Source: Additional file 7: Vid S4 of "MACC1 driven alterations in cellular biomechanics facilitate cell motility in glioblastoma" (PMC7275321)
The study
The authors overexpress MACC1, a gene linked to metastasis and tumour cell migration, in the human glioblastoma lines U251 and U138, and compare these with control cells (EV) for motility, stiffness, adhesion, cytoskeleton and formation of 3D aggregates.

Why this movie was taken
It belongs to the 3D aggregate formation assay (liquid overlay). 50,000 cells are plated per well of a 96-well plate coated with 4% agarose and left for 6 h before imaging starts. Two labelled panels: left U251 EV (control), right U251 MACC1 (overexpressing). Greyscale images, apparently transmitted light, with no fluorescent marker described; the authors use brightness relative to background as a measure of aggregate compactness. The methods give one image every 15 min for 72 h; the movie has 279 frames, so about 70 h if every image is shown. No clock or scale bar is visible in the frames seen.

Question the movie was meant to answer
How do the size, shape and internal density of the aggregates change over time, and does MACC1 overexpression make any difference?

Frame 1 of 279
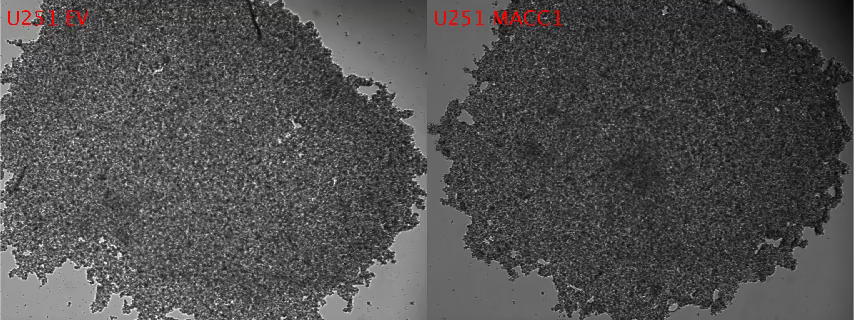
U251 glioblastoma cells have settled on agarose, which offers them almost nothing to grip, so they can pull only on one another. In other spheroid systems, cadherins (often N-cadherin in glioma cells) and integrins bound to secreted matrix link neighbours, and actomyosin tension then draws the loose sheet into a compact, rounded aggregate. MACC1, known elsewhere as a transcriptional activator of the MET receptor gene, could alter adhesion, contractility or motility; comparing the two wells tests whether it changes how fast and how tightly the cells compact.

About 6 h after plating, both populations already form a broad, continuous but loose cell sheet. Individual cells still give a fine grain, light passes between them, and a few small gaps remain inside the control sheet. The ragged margins, with chains and clumps of cells enclosing holes, suggest that contacts hold the cells together but tension has not yet smoothed the edge. The control sheet runs out of view on several sides, while the MACC1 sheet fits more nearly within its field and has a darker central patch, probably thicker or more closely packed cells. That may be an early lead in compaction or just uneven seeding; the MACC1 background is also dimmer, so raw darkness cannot be compared between wells.

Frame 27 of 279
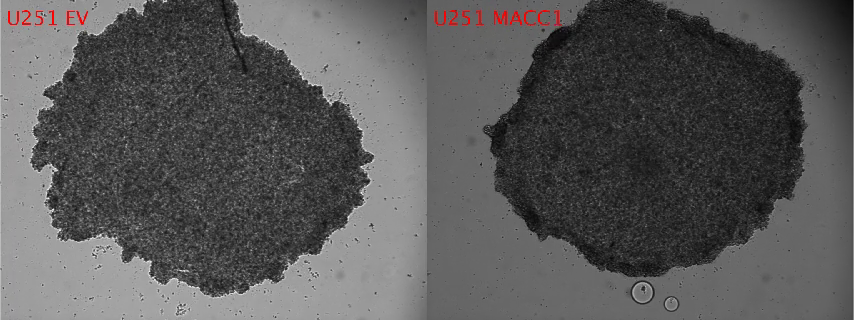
Over about 6.5 h, both populations pull inward as coherent sheets, probably through actomyosin tension passed along cell-cell contacts, with little drag from the agarose. The MACC1 sheet loses about a quarter of its width at a steady pace. The control narrows at a similar proportional rate once its sides are in view, so MACC1 has not clearly sped up shrinkage so far. The internal gaps in the control sheet largely close and the grain tightens, while only scattered cells or debris are left outside. Packing, rather than cell loss, therefore probably explains most of the shrinkage.

The wells differ at their margins. MACC1 cells absorb most of their chains and holes into a smoother edge, where a dark, thick rim develops from about midway, probably as border cells pile up or the sheet curls. Control cells shorten their protrusions but keep a lobed edge with only faint thickening. Stronger adhesion or edge tension could explain this, as could seeding. The MACC1 central patch has not spread, which weakens my idea that it marked early compaction.

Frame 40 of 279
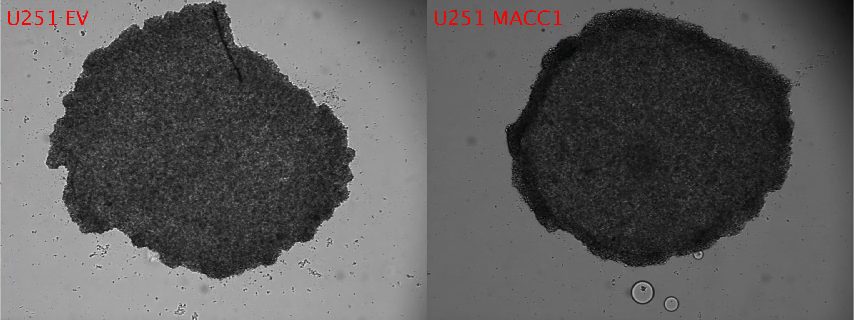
Both aggregates keep contracting at nearly matched rates, each losing roughly a tenth of its width in about 3 h, so MACC1 still shows no clear advantage in overall shrinkage. Steady inward movement without visible tearing fits sustained actomyosin tension shared through cell contacts.

The difference at the margin grows. MACC1 cells extend their separate dark rim patches into a nearly continuous, broader band and draw the last side projection down to a nub. The band has a paler, granular outer fringe, which makes a rolled or multilayered edge plausible, though a side view would be needed to tell. The sheet's interior stays comparatively thin.

Control cells compact more evenly: the bright slits between them fade, their texture darkens against a steady background, and lobes shorten and begin to thicken, especially along the lower margin. A deep side notch persists. A peak also remains beside the embedded fibre, which shifts with the sheet and may locally resist rounding, so not all of the shape difference can be credited to MACC1.

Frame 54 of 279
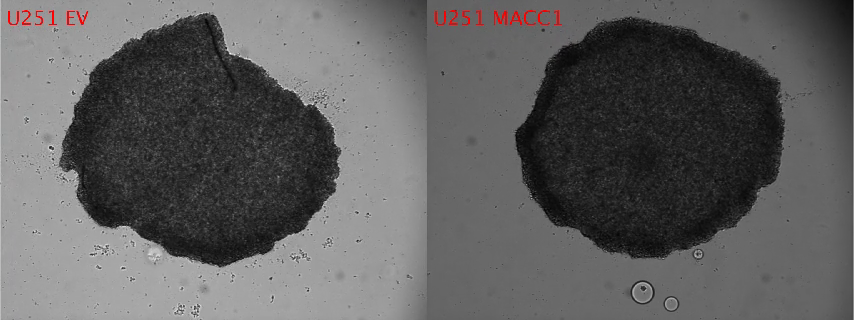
The control cells now build the thick margin that MACC1 cells formed hours earlier, so rim formation looks like a shared step of compaction that differs in timing rather than a MACC1-specific trait. In the control, the dark band starts along the lower margin, then spreads up both flanks as neighbouring lobes merge and the side notch becomes shallower. Border cells have neighbours on only one side, so contractile tension probably draws them inward and piles or curls the edge.

Over about 3.5 h the control loses roughly a tenth of its width, while MACC1 loses only about 6%, so the rates no longer match as they did before. MACC1 cells may be slowing because their more compact sheet increasingly resists compression, though seeding could also contribute. Their interior darkens slightly toward the rim, suggesting that thickening now reaches inward. The control's peak still persists beside the fibre, which is carried along with the contracting cells.

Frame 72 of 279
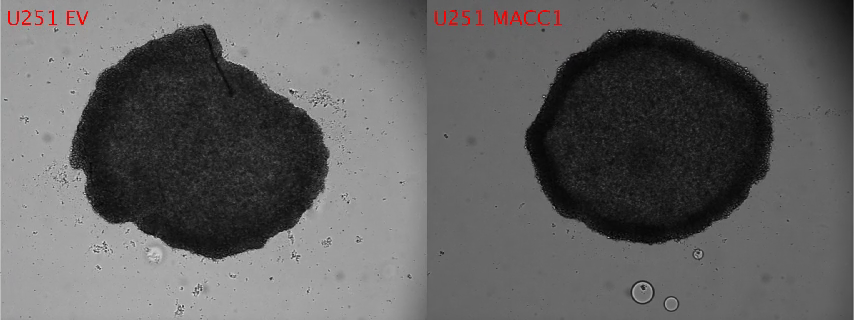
Both aggregates keep contracting as coherent tissues, losing about 7% (control) and 8% (MACC1) of their width in 4.5 h. Their rates nearly match again, and MACC1 shortens more along its other axis (about 10% against 7%), which weakens my idea that its compact sheet was beginning to resist compression.

MACC1 cells close their rim into a complete dark ring and smooth most remaining lobes, leaving one blunt corner. The ring sharpens against an interior that stays granular and passes only about 12% less light than before, so most of the new thickness builds at the border rather than evenly across the sheet. Border cells probably pile up or fold under edge tension, with the looser outer fringe perhaps still being drawn in.

Control cells darken their interior slightly more, by about 17%, as pale gaps between them fade, suggesting closer packing or added thickness in both sheets. Their rim broadens with a diffuse inner boundary, so the clearest difference between the wells is how sharply the border stands out. Lobes on the flank away from the side notch merge, but the notch and the fibre-associated peak persist, so local geometry still limits rounding and complicates attributing the shape difference to MACC1.

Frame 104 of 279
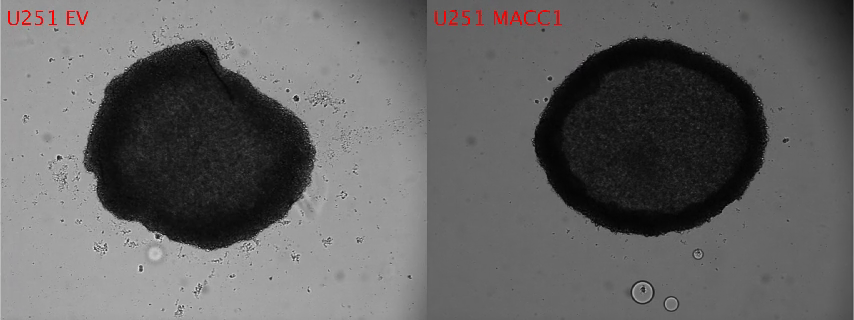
Both aggregates now turn flat sheet into thick border, and the control adopts the ring architecture MACC1 cells reached earlier. Over about 8 h contraction slows in both. The control loses about 11% along both axes, while MACC1 loses about 5% of its width and 7% of its height, nearly all in the first half, and then almost stops. They end nearly equally wide. The earlier slowing of MACC1 therefore recurs, and greater resistance to compression becomes plausible again.

MACC1 cells draw the loose outer fringe into a broader, uniformly dark ring and round off the last corner. Their thin centre loses about 18% of its area, against 13% for the outline, so the ring probably gains cells from the sheet by piling or folding. The centre also passes about a sixth less light, so the cells left there are probably packing or thickening too.

In the control, a dark band strengthens just inside a still-granular fringe and spreads around most of the perimeter, leaving a paler centre that dims by a similar fraction. Its diffuse thickening, which I contrasted with MACC1's sharp ring, now looks like an earlier stage of the same process. Its small flank notch and fibre-associated peak still resist rounding.

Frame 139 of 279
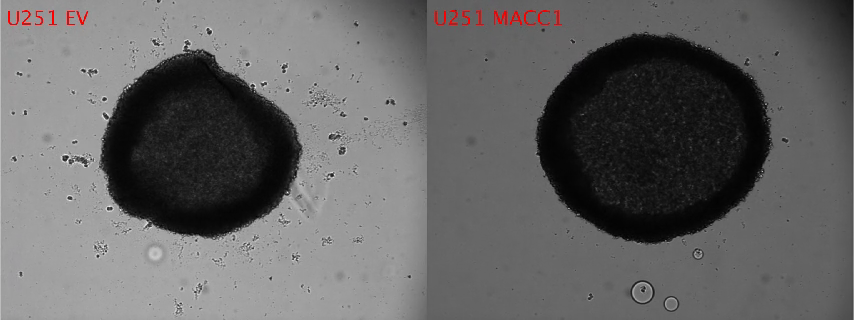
The two aggregates now part ways: control cells keep compacting, while MACC1 cells stop shrinking and expand slightly. Over almost 9 h the control loses about 12% of its width and 10% of its height and becomes smaller than MACC1. Its ring darkens and gains a clearer inner edge, the flank notch nearly disappears, and the fibre-associated peak shortens but persists, so contractile tension probably still dominates there.

MACC1 cells hold their width and extend about 5% along the shorter axis, mostly in the second half, so the aggregate becomes rounder and covers about 7% more area. Resistance to compression could explain the halt but not this expansion; proliferation, relaxing tension or slumping of a thick ring could contribute. The ring takes up all the added area, moving outward at most of the margin and also broadening inward on one flank, while the centre keeps its size. The centre first dims slightly, then its grain coarsens late in the interval, perhaps as cells round up or separate locally.

More dark cells or clumps collect around the control, mainly later. Shedding is possible, but those in view cover well under a tenth of the area the aggregate has lost, so packing and thickening still better explain its shrinkage.

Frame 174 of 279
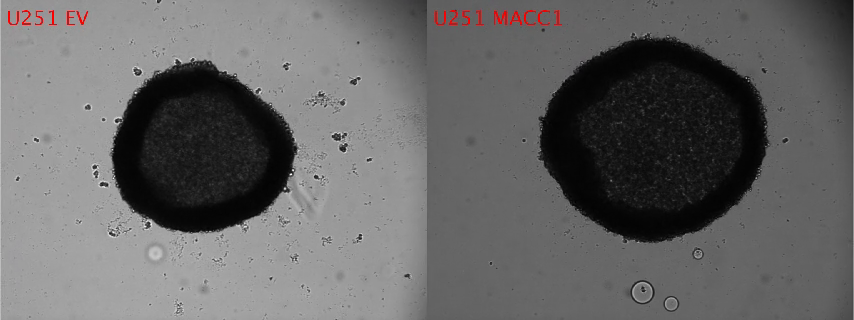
Control cells remain the stronger compactors. Over almost 9 h their aggregate steadily loses another 8% along both axes, so contractile tension still outweighs resistance, though less markedly than before. They draw in the fibre-associated peak, leaving a low shoulder, and erase the flank notch. The crease beside the peak fades as the ring darkens over it, so the obstacle, if the fibre was one, has not prevented further rounding. Nearly all the shrinkage is in the ring, which loses about 18% of its area against 5% for the thin centre. Its loose fringe therefore probably packs in as the ring becomes darker and crisper.

MACC1 cells lose only 2–3% of their width and height, yet this gives back most of the area they had just gained. Their earlier expansion therefore reverses, which argues against sustained growth or relaxation. They also rearrange: the ring thickens inward on one flank, making the coarse-grained centre asymmetric and about 14% smaller, probably as cells pile or fold there. Small bumps roughen the edge, perhaps cells rounding or loosening at the surface.

Loose clumps around the control shift position without clearly accumulating, so shedding remains possible but gains no support, and denser packing better explains the shrinkage.

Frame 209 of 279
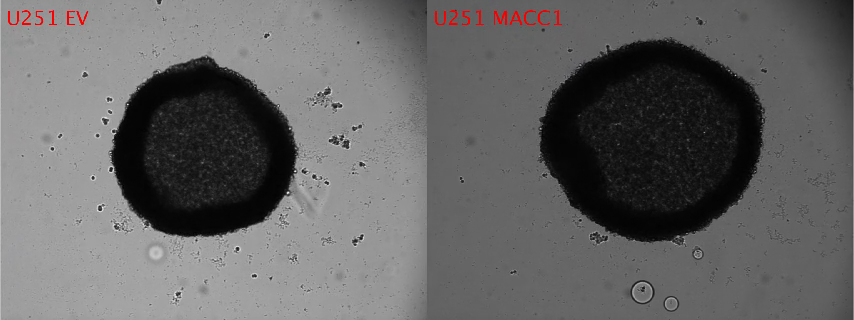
Control cells now stop compacting and relax slightly, so outward forces probably balance or exceed contractile tension. Over almost 9 h their aggregate holds its width but lengthens about 5% along the shorter axis, mostly in the second half, and its area grows about 6%. The thin centre keeps nearly the same size, becomes rounder and develops a coarser, brighter grain, perhaps as cells round up or locally separate. The thick ring moves outward over much of the margin and broadens slightly, and the remnant of the fibre-associated peak stands out again. Proliferation, tension loss or slumping could each explain this.

MACC1 cells went through a similar halt, expansion and coarsening about 18 h earlier, so the divergence I described then looks partly like a difference in timing. The control nevertheless settles at a smaller size.

MACC1 cells now change little, losing about 2% of their width while their lopsided ring persists. Around midway a compact clump appears free in the medium, and two such clumps then settle against or beside the lower margin and stay there. They therefore probably arrived by drifting in, rather than by budding from the nearby edge.

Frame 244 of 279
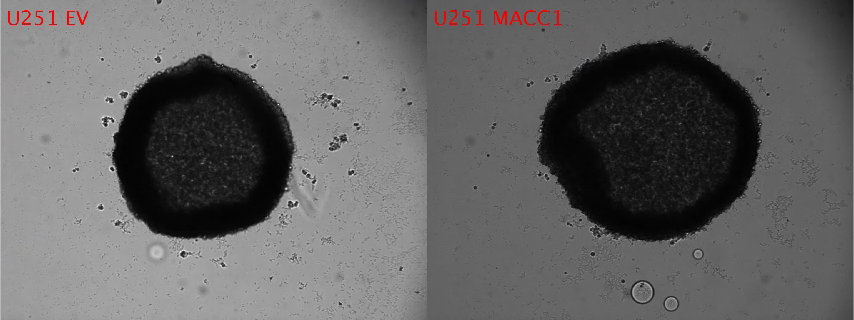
Both aggregates have nearly reached a standstill in size, with contractile tension probably close to balance against the packed cells' resistance, yet the rings still slowly rearrange. Over almost 9 h the control narrows about 2% and lengthens by a similar amount, shared between the fibre-associated peak, which becomes more pointed, and the opposite margin. Its area grows only about 1%. The earlier expansion therefore does not continue as general growth, which weakens proliferation as its main cause.

The control's thin centre narrows gradually by about 7% as the dark ring advances inward, mostly from the flank beside the peak. Along that same flank a paler, granular fringe emerges outside the ring. Cells there may be moving or folding inward, leaving a looser outer layer; surface cells rounding up could also explain the fringe. Within both centres the coarse grain keeps almost the same pattern over an hour, so cells there seem to exchange places little.

MACC1 cells lose about 1% of their width and 2% of their area and keep the larger, lopsided ring, although a small indentation deepens on its thick flank. Loose clumps continue to shift around both margins, so shedding remains unproven.

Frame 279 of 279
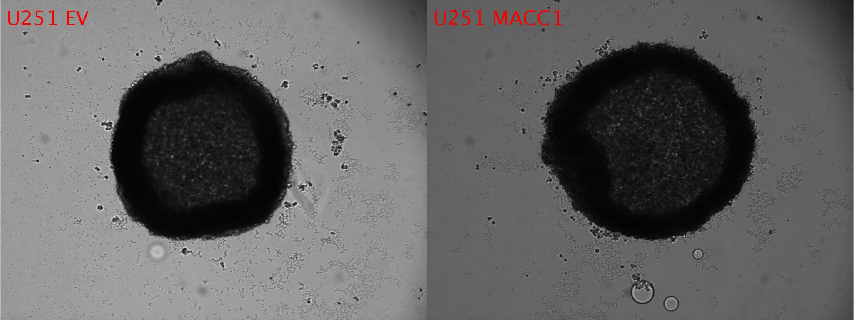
The two aggregates drift in opposite directions: MACC1 cells still compact slowly, while the control swells slightly. Over almost 9 h the MACC1 aggregate loses about 3% of its width and 2% of its height, but its thin centre narrows by roughly a tenth as the dark ring advances inward, most clearly on the flank opposite the thick one. Cells are probably piling or folding from the central sheet into the ring. What remains of the centre passes slightly more light, fitting a sheet that thins as it gives up cells. Its margin grows bumpier, and clumps gather beside the upper flank; loosening surface cells or drifting debris could explain both.

Control cells keep their width and extend about 2% along the other axis, but their outline covers about 6% more area because much of the margin moves outward. The dark body grows a little, and the granular fringe spreads further around it, consistent with a loosening outer layer; growth could also contribute. Their centre stops narrowing.

Neither aggregate becomes a uniformly dense spheroid in this view. The control ends smaller, with MACC1 about a fifth wider, so MACC1's early rim did not lead to tighter final compaction here. With one well each and uneven starting sheets, that difference cannot be credited to MACC1 alone.

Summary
U251 cells on agarose have little to grip, so they adhere to and pull on one another. Actomyosin tension carried through cell contacts probably drives the compaction; in mammary lines, aggregation needs cadherin and actin (PMC6361217). Times count from the start of imaging, about 6 h after plating, assuming every 15-min image is shown. Both populations begin as loose, ragged sheets and contract as coherent tissues. Shrinkage is fastest in the first 13 h, when MACC1 loses over a third of its width. MACC1 cells thicken their margin from about 3 h and close it into a dark ring by about 18 h; control cells follow, with a clear ring by 26–35 h. Border cells probably pile up or fold, leaving a thinner centre. MACC1 nearly stops shrinking by 22–26 h and expands by about 7% in area by 35 h, then slowly shrinks again to the end. The control compacts until about 43 h, then regains about 14% of its area by 69.5 h. The size gap therefore peaks near 43 h, when MACC1 covers about half as much area again, and later narrows. At the end neither is uniformly dense, and MACC1 is about a fifth wider.

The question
Partly answered. Both aggregates shrink, round up and darken, mostly at the margin. MACC1 cells smooth their edge and form the ring earlier (frames 54, 72 and 104), but they stall sooner. The two are nearly equal in width at frame 104; afterwards the control becomes smaller, with a narrower centre (frames 209 and 279). MACC1 therefore goes with earlier rim formation but a larger, lopsided final aggregate. Density differs less. Relative to each well's background, the two centres transmit similar light through frame 104; by the end the control's centre passes about a quarter less. The rings are too dark to compare, and darkness reflects thickness as well as packing. The authors' example U251 sequence, whose label does not say control or MACC1, also forms a dark ring with a paler centre and stalls after about 25 h (if also imaged every 15 min), so this architecture belongs to the line rather than to MACC1. With one well each, uneven starting sheets, a cropped control and an embedded fibre, the movie cannot show that MACC1 caused the differences.

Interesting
First, both U251 aggregates become a thick ring around a thin centre rather than a solid spheroid, whereas the authors' example U138 aggregate darkens throughout. Edge tension may curl or pile border cells. The dark ring is certain, its thickness and mechanism are not. Confocal or light-sheet side views, with blebbistatin to block myosin, would test it.

Second, each aggregate halts, expands and coarsens its central grain, MACC1 about 18 h before the control. MACC1 then gives the gain back, while the control keeps it and swells again at the end. This could be a shared switch from contraction to relaxation, with rounding or separating cells; slumping or proliferation could contribute. In mammary cell aggregates, re-expansion after compaction marks growth (PMC6361217). I am moderately sure of the event, but not of its cause. Replicate wells with nuclear labels, a death dye, a proliferation blocker and laser cuts to measure tension would help.

Third, the ring thickens asymmetrically: MACC1 builds one thick, indented flank, while the control keeps a peak beside its fibre. The example U251 sequence also becomes lopsided with no fibre in view, so an obstacle is not required; local folding could steer cell flow. The fibre link is suggestive only. Tracking sparsely labelled cells, with and without a placed fibre, would test this.

